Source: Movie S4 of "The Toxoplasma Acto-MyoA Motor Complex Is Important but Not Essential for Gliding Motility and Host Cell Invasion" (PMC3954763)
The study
The authors remove genes for parts of the parasite's actin-myosin motor, including the motor protein myosin A (MyoA), and test gliding, egress from host cells and entry into host cells.

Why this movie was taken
It belongs to a time-lapse set used to compare how individual control and myoA knockout tachyzoites interact with host cells. Here the parasite is a myoA knockout. Parasites were released artificially from infected cells by scratching and passing through a needle, then added to human foreskin fibroblasts (HFFs) in a glass-bottom style dish at 37 °C and 5% CO2; events were watched after about 20 min, once parasites had settled. Single greyscale panel, 40x objective; no fluorescent marker is described for this movie. One frame per second, 51 frames, printed clock 00:00 to 00:50 (minutes:seconds). Scale bar 5 µm.

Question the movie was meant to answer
Does a parasite without MyoA enter the host cell, and if it does, how long does that take and is the movement steady or interrupted?

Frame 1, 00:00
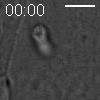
The system is a single *Toxoplasma* tachyzoite lying on or at a fibroblast, the host it must enter to replicate. In the standard model, the parasite attaches by its apical end. Micronemes secrete adhesins, and the rhoptries inject RON proteins into the host membrane, where they bind AMA1 on the parasite to form a tight, ring-like junction. MyoA, anchored in the inner membrane complex beneath the plasma membrane, pulls on short actin filaments coupled to these surface proteins and drives the parasite through the ring into a vacuole formed from host membrane. Wild-type entry usually takes under a minute. This parasite lacks MyoA, so the movie tests whether another force, perhaps a second myosin or the host's own membrane and actin, can move it inside, and how steadily.

At this moment the parasite is about 5 µm long and 2 µm wide, slightly short for a tachyzoite, so it is probably tilted relative to the host surface. One end is sharper, with internal structure, while the other is blurred and probably lies at a different height. The body narrows slightly between them. That could be an early junction squeezing the cell, or only tilt and defocus. Without a membrane marker, one frame cannot show which end is apical or whether entry has begun.

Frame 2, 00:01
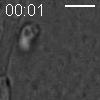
The parasite swings through about 70° within a second, which suggests it is held near its sharper end and free elsewhere. The blurred rear end sweeps about 4 µm sideways while the host edge does not shift. The front half is dragged too: its ring-like interior moves about 2 µm the same way, so the cell is not rigidly pinned along its whole front. What remains near the old site of the sharp end is a small lobe, about 1 µm across, set off by a dark crease beside the rounded body, and the cell is now bent. The held end is probably apical, so the lobe may be the tip attached to, or beginning to enter, the host, with the crease marking the tight junction. A fold or tilt of the bent cell would look similar, so entry is not yet shown.

Because the body pivots around one end rather than moving along its own axis, this is not clear gliding. A residual motor or elastic bending of the parasite's cytoskeleton could swing it, as could a push from host or fluid. The mid-body narrowing noted earlier has not persisted, so it was probably tilt or bending rather than a junction.

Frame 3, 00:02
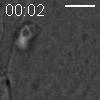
The parasite stays held at the same spot, and its swing slows about tenfold: the rear turns only 6-10°, moving about half a micrometre, against roughly 70° in the previous second. The fast pivot was therefore a brief burst, perhaps an elastic recoil or a short push, rather than sustained gliding, although a slow swing in the same direction continues.

The front changes more than the rear. The side lobe keeps its place but loses contrast, while the bright body beside it tapers to a point and a straight oblique border now separates the two. If the lobe is the apical tip slipping under the host membrane, it would fade like this, because host cytoplasm matches its refractive index better than medium does. The border would then be the tight junction. Tilt or a focus shift could do the same, and the lobe has not clearly grown as the bright part shortened slightly, so entry remains plausible but unproven.

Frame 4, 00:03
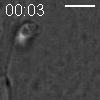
The parasite's free rear keeps swinging around the held front in the same direction as before. It turns another 10° or so and moves about 0.6 µm along an arc, while its distance from the front stays near 3.7-3.9 µm. A cell feeding forward through a fixed ring at the host surface should bring its rear closer to the front, so this is a slow continuation of the pivot, not an advance. The bent cell straightens as the rear comes round, which is why its bright part looks shorter, and the rear brightens, probably because it is tilting to another height. With MyoA absent, another parasite myosin, such as MyoC, elastic straightening or host membrane could turn it; in other work, host membrane trapping the apex of a MyoA-lacking parasite could itself rotate the cell (PMC5101828).

The lobe's outline has sharpened again, and it forms a nearly continuous oval with the main body, still divided by an oblique border. Its fading at 00:02 was therefore weak evidence for entry into host cytoplasm and was probably tilt or focus. The border's persistence keeps a tight junction possible, but penetration is not shown.

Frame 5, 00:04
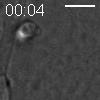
The parasite continues its slow swing: the blurred rear moves about 0.6 µm round the held front, another 9°, at the same pace as the previous second, and remains about 3.6-3.7 µm from it. The cell looks more compact because it has nearly straightened and its rear is more sharply bright, not because its rear has been drawn measurably closer to the front. A constant radius with a changing angle fits a cell attached at one end and turning on it.

The dark edge at the front stays almost in place, but a small rounded bump, roughly 0.7 µm across, now shows just beyond it. It could be the apical tip under host membrane with the dark crease as a tight junction, a host membrane ruffle, or part of the parasite coming into focus. Since the rear is not feeding forward, the bump alone does not make penetration likelier. The earlier lobe now blends into the main body, so the oblique border I treated as a possible junction was probably a fold or internal structure; the new crease is the better candidate. What turns the cell without MyoA, a parasite motor or the host, is not reported here.

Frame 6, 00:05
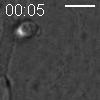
The parasite makes no forward progress this second, and its swing around the held front goes on. The rear moves about 0.7 µm across the body axis, another 10-11°, while the front stays nearly in place and the rear remains about 3.7 µm away. Since 00:01 the cell has turned roughly 40° at a fairly even pace without shortening as it would if it were feeding through a junction, so these seconds show reorientation on an attachment rather than interrupted entry. The body now lies straight, with its rear on the side of the front facing the host edge.

The rounded bump ahead of the crease has flattened into a thin crescent hugging the front. An entering apical tip should enlarge, so I now favour a host membrane fold raised against the parasite, or an optical edge. The dark crease persists as a curved rim around the front without forming a clear constriction, so a tight junction remains possible but unproven.

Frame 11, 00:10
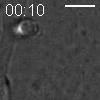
The parasite slows to a near standstill over these five seconds. Its front rim holds its place, and its rear shifts only about 0.5 µm, mostly across the body axis: a turn of 7-8°, about 1.5° per second against about 10° per second just before. The rear ends about 4 µm from the front, slightly farther than at 00:05, so the cell is not feeding inward. In other work MyoA-bearing tachyzoites took about 30 s on average from the first constriction to the end of entry (PMC5101828), so five quiet seconds without a clear constriction do not show that entry has begun and stalled; the parasite may simply be attached and waiting.

The front does reorganise. From 00:06 a curved dark line persists just behind the tip, marking off a cap roughly 0.5 µm deep, and the body behind it looks rounder. This line is a better junction candidate than the outer rim, with the cap as the apical tip held in the ring. But the cap does not lengthen and there is no clear narrowing, so an apical fold or tilt remains possible and penetration is unproven.

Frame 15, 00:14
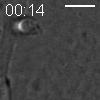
The parasite is still anchored at its front and turns slowly in place instead of moving inward. Over four seconds its rear swings about 10°, some 0.7 µm across the body axis, in the same direction as before, while the front limit holds within a few tenths of a micrometre and the rear stays about 4 µm away. For roughly nine seconds, then, this MyoA-lacking cell has kept its attachment and shifted its angle without visible entry.

The front does change shape. The curved line behind the tip breaks up by 00:11 into irregular dark patches, and by 00:14 the front looks more tapered, while the rear edge becomes a smoother crescent. Changes at both ends without advance suggest a small roll or tilt of the cell, though a reshaping apex could contribute. A tight junction should persist as a ring around the body, so the line I favoured at 00:10 was probably a fold or internal structure, and penetration remains unproven.

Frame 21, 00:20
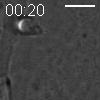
The parasite as a whole hardly moves, but its front is reorganising. The rear swings only another 4-5° in six seconds, about 0.3 µm, while the front limit shifts a few tenths of a micrometre, obliquely. From about 00:16 a small front compartment, roughly 1-1.5 µm long, becomes set off by dark lines from the rounder rear body, and by 00:20 the flank away from the lower edge dips where they meet.

A narrow front joined to a swollen rear is how a tachyzoite looks when its apex has passed a tight junction, and this boundary lasts several seconds. That reopens the possibility of a junction, which I set aside too firmly at 00:14. The dip is clear on only one flank, however, and the rear stays about 4 µm from the front, so a bent or tilted apex still fits. If the apex has engaged the host, the wider body is not yet following, and nothing in view tells whether the missing MyoA, an incomplete junction or an unready host membrane is the reason.

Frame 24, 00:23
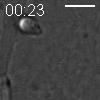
The parasite remains held at its front, and its rear begins to close on it. The tip stays within about 0.2 µm, while the rear shifts about 0.8 µm in three seconds, more than half of it in the last second and partly across the body axis. The rear-to-front distance falls from about 3.9 to 3.5 µm, the first clear shortening since the slow swing began. Feeding through a ring would shorten the cell like this, but so would the rear lifting as the cell tips on its attachment, and the rear crescent broadens as if its angle to the view is changing.

The front compartment persists to 00:22 as a pale spot framed by dark lines. By 00:23 it has broken into dark patches and the cell is a more continuous egg shape, with a broad rear tapering to a blunt tip. A tight junction should keep a narrow waist while the cell is held, so this weakens the constriction I reconsidered at 00:20; a rolling apex or internal organelles probably produced it. The taper could still be an apex pressed into host membrane, and the late rear shift could be a weak push from a parasite motor or the host, but neither is shown.

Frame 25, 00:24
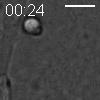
The parasite breaks its long stall with an abrupt movement: within one second its rear draws about 1 µm toward the front, while the front limit stays within a few tenths of a micrometre. This is the largest shift since the early pivot and shows that the late rear movement at 00:23 was leading into a real change. The anchored cell has probably tipped up on its apical end, because its outline shortens and the bright rear crescent becomes an evenly bright disc about 2.4 µm across, as if seen more nearly end-on.

A small front compartment, about 1 µm across, is again set off from this disc, with a dark notch on one flank. A rear pulled forward behind a narrow apex would also fit a burst of entry through a tight junction. However, the compartment has not enlarged, so tilting explains the change at least as well. A residual parasite myosin, elastic recoil or host membrane could supply the push; penetration remains unproven.

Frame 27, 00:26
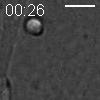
The parasite keeps tipping up onto its held front, but more slowly than in the burst at 00:24. Its rear edge moves about 0.4 µm toward and across the front over two seconds, most of it in the first, while the front limit shifts only about 0.2 µm. The cell now looks like a nearly round disc about 2.5 µm across, close to a tachyzoite's width, as expected if its long axis points steeply toward or away from the host surface.

The small front compartment merges into this disc and its flank notch fills in, so the notch was probably a tilted apex rather than a junction's waist. A vertical parasite could still be entering, since any constriction would now lie beneath its body, out of view. Its strong contrast suggests that much of the cell remains outside. Without MyoA, reorientation on an apical attachment is therefore better supported than penetration, and its force remains unknown.

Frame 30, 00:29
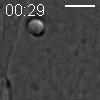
The parasite continues to settle upright over its held front, but slowly. Its bright body shifts about 0.3 µm toward the front over three seconds, mostly after 00:27, while the dark front rim moves only about half as far. The body is thus coming to lie more directly above its attachment, and its outline becomes rounder. This is much slower than the burst at 00:24, so that burst was not the start of fast, sustained movement.

The disc stays about 2.5 µm across and keeps its strong contrast, so there is no sign that a large part of the cell has sunk into the host. A dark spot, about 0.3 µm wide, sharpens near its centre by 00:29; it is probably an organelle, or perhaps part of the apical complex, coming into line with the view. In this pose, entry would run mostly along the line of sight, so slow penetration beneath the body cannot be excluded. A residual parasite myosin, adhesion or host membrane movement could drive this small realignment.

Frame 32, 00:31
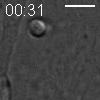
The parasite stays upright over its attachment, but a new structure appears beside it. A faint, pale bump is barely visible against one flank at 00:30 and by 00:31 extends roughly 0.8 µm beyond the body, on the side toward which the cell has shifted by about 0.3 µm. Its low contrast would suit an apical tip just beneath the host membrane, or a host membrane ruffle raised where the parasite presses. A secreted or shed bit of parasite membrane is also possible. It lies to the side of the rim I have been calling the front, so if it is the entering apex, my placing of the apical end was wrong.

The parasite's interior turns mottled and its dark rim becomes more symmetric, as expected if it rolls or tilts slightly. The body remains about 2.5 µm across with no waist at the bump, so little, if any, of it has entered. Whether the bump grows while the body shrinks will be the useful test.

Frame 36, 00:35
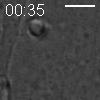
The parasite stays at its attachment, but its optical boundary with the surroundings weakens, the best hint so far that it may be sinking into the host along the line of sight. Its bright flank dims quickly from 00:31 to 00:33 and then stays dim, and by 00:35 the interior is nearly as grey as the fibroblast, with only a pale cap left on one side. The host edge stays about as distinct, so a general focus change is less likely. A parasite tilting or moving vertically could still dim this way without entering, and the persistent dark rim shows that it is not fully blended with the host.

The side bump becomes clearer by 00:32-00:33, reaches about 1 µm, then stops growing and becomes more oblique, while the body keeps its width. It therefore fails the test for an entering apex; a host ruffle or extruded membrane is more likely. At 00:35 a separate faint shadow extends 0.3 µm or so beyond the dark rim, beside the bump and on the side of the front about which the cell had turned. It could be host membrane deforming around the cell or the first part of the parasite beneath it. Without MyoA, host membrane activity might help entry, but penetration remains unproven.

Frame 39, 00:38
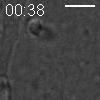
The parasite now projects a dim lobe from its round body, the strongest sign so far that entry may be under way. The shadow I read at 00:35 as possible host membrane was probably the start of this lobe: it lengthens through 00:36 and 00:37, and by 00:38 reaches about 2 µm beyond the body, its tip advancing at about 0.4 µm per second. The body itself shrinks slightly, from about 2.6 to 2.3 µm, and shifts about 0.3 µm the other way. Dark marks on both flanks meet a narrower neck, perhaps 1.4 µm wide, where a tight junction would grip. The neck lies within about 0.5 µm of the point around which the cell swung before it stood up, so the held end was probably the apex, and the parasite seems to be entering at its original attachment rather than at the side bump.

A low-contrast front beyond a waist, with a sharper rear outside, is how the control parasite of this set looks when half entered. But the two parts together span about 5 µm, close to a full parasite length, so some of the lengthening may be the upright cell tipping back down with one end out of focus. If this is entry, it begins visibly only after a long hold, and the force that replaces MyoA, another parasite myosin or the host, is not shown. The next test is whether the outer body empties into the lobe.

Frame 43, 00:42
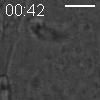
The parasite is now probably passing into the host cell, because the outer body meets the test set at 00:38: it empties as the lobe grows. The dark marks at the neck stay within about 0.2 µm, while the sharp outer body shrinks from roughly 2.2 to 1.7 µm by 00:41. By 00:42 only a small, irregular, low-contrast rear remains behind them. On the other side the lobe's far edge advances about 1.7 µm in four seconds, an almost constant 0.4 µm per second, and the lobe fills out to near full parasite width. A cell feeding through a fixed tight junction into a vacuole would look like this, and the control parasite of this set shows the same sequence, with its front moving at 0.2-0.3 µm per second. The lobe gains more length than the outer body visibly loses, as expected if part of the upright cell's length was hidden along the line of sight. Simple tipping down, my alternative at 00:38, fits less well, though without a membrane marker it is not excluded.

The visible passage is thus steady, not jerky, and no slower than the single control, although MyoA is missing. Another parasite myosin, such as MyoC, or host membrane pushing forward around the rear could supply the force. Pale rims still border the rear, so completion is unproven.

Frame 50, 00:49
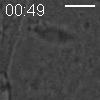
The parasite now looks wholly or almost wholly inside the fibroblast. The waist between rear and lobe disappears between 00:43 and 00:46, leaving one smooth, tapered oval, roughly 6 µm by 2 µm, that is nearly as grey as the host. The pale rim beside the rear breaks up and fades, as expected if the last exposed membrane is being covered. The front keeps its earlier pace until 00:44, gaining about 0.7 µm, and then nearly stops, adding only about 0.3 µm by 00:49; the rear follows by a few tenths of a micrometre. A front that halts when the rear has gone in is what the end of entry should look like, and the control parasite of this set also stops soon after its rear disappears.

The rear's dark marks split into small spots. They could be host membrane pinching closed and leaving vesicles or ruffles, but sealing is not resolved; the control also keeps a dark patch at its rear after entry.

If this is entry, the visible passage takes about 10 s, from 00:35-00:36 to 00:46, and runs without a visible stop. MyoA was therefore not needed for this entry. A residual myosin or host membrane forces probably did the work, though sinking out of focus is not fully excluded.

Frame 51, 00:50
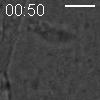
The parasite has stopped making clear progress and rests at the low contrast expected of a cell surrounded by host cytoplasm. Its tip has not moved measurably in the last second, the dark spots by its rear stay within about 0.2 µm, and the dark patch at its front only becomes a little more diffuse. No bright outer body or waist returns, which favours entry over a brief tilt, although sinking out of focus could look similar. The flank near the rear looks a little more sharply bordered and the pale patches there rearrange, so host membrane may still be settling at the entry site; closure of the vacuole is not resolved.

The movie thus supports entry without MyoA: about half a minute of attachment and reorientation without visible entry, then an uninterrupted passage visible for about 10 s. Whether the delay was caused by the missing MyoA cannot be judged from one parasite, and some slow penetration may have been hidden beneath the upright body. The force remains unidentified.

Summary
A *Toxoplasma* tachyzoite normally enters by gripping a tight junction with the host membrane and pulling itself through with MyoA-driven actin, into a vacuole made from host membrane. This parasite lacks MyoA. Held at one end, it swung about 70° in the first second and another 40° by 00:05. It then turned only about 25° more until 00:22, with its rear always 3.6-4.1 µm from the held front, so it was reorienting on an attachment, not moving inward. At 00:23-00:24 its rear closed on the front by more than 1 µm as it probably tipped upright, and it appeared round until about 00:35.

From 00:35-00:36 a low-contrast lobe extended from the round body. Its neck lay within about 0.5 µm of the point the cell had pivoted around and then stayed fixed. The lobe advanced about 0.4 µm per second until 00:44 while the outer body emptied, and the waist disappeared by 00:46. By 00:50 an elongated parasite lay almost as grey as the fibroblast, as expected of a cell surrounded by host cytoplasm. Entry is the best reading, but vacuole closure was not resolved. The force is not reported by the movie. In other work, MyoC spreads along the periphery of MyoA-lacking parasites and its depletion lowers their residual invasion (PMC4231161), while blocking host actin turnover also sharply reduces their entry (PMC5101828).

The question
Yes, probably: this parasite enters without MyoA. A lobe grows beyond a narrow, fixed neck while the outer body empties (00:36-00:42), the waist disappears (00:43-00:46), and low contrast persists to 00:50. The control parasite of this set goes through the same sequence, which makes simple tipping or sinking out of focus unlikely, though not excluded.

The visible passage takes about 10 s and is steady, slowing only after 00:44 as it finishes. The control's visible passage takes about 16 s, so this one is no slower. It is much faster than the other knockout filmed for this set, whose passage lasts minutes, and than the 64-1413 s reported for MyoA-lacking parasites elsewhere (PMC5101828). The true duration could be longer here, because penetration may have begun unseen beneath the upright body. The interruptions, a near standstill from 00:05 to 00:22 and a jump at 00:23-00:24, come before visible entry. One parasite cannot show that MyoA loss caused that delay.

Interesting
1. The parasite probably stood upright before visible entry (00:24-00:35), and the slow knockout of this set also became round before its lobe appeared; the control did not. The pose could help the apex engage the host, or hide early penetration. I am moderately sure of the pose, not its role. Side-view or fast 3D imaging with a labelled junction protein (RON) would time junction formation.

2. A side bump (00:30-00:36) and dark spots behind the entered parasite (00:46-00:50) could be host ruffles, host vesicles or shed parasite membrane. Other work reports host membrane ruffles that enwrap MyoA-lacking parasites and push them in, and host membrane that can rotate a parasite trapped by its apex (PMC5101828), so the early swing may not be the parasite's own. Confidence is low. The control also keeps a dark patch at its rear. Host membrane and actin markers, plus a parasite surface label, would distinguish these.

3. Once visible, passage ran at control-like speed, so junction formation or engagement may limit entry more than the passage itself. Confidence is low, given possible hidden entry and the minutes-long passage of the other knockout. Many control and knockout entries should be timed from RON ring appearance, with MyoC depletion and host-actin inhibition tested separately and with washout to spare parasite actin.

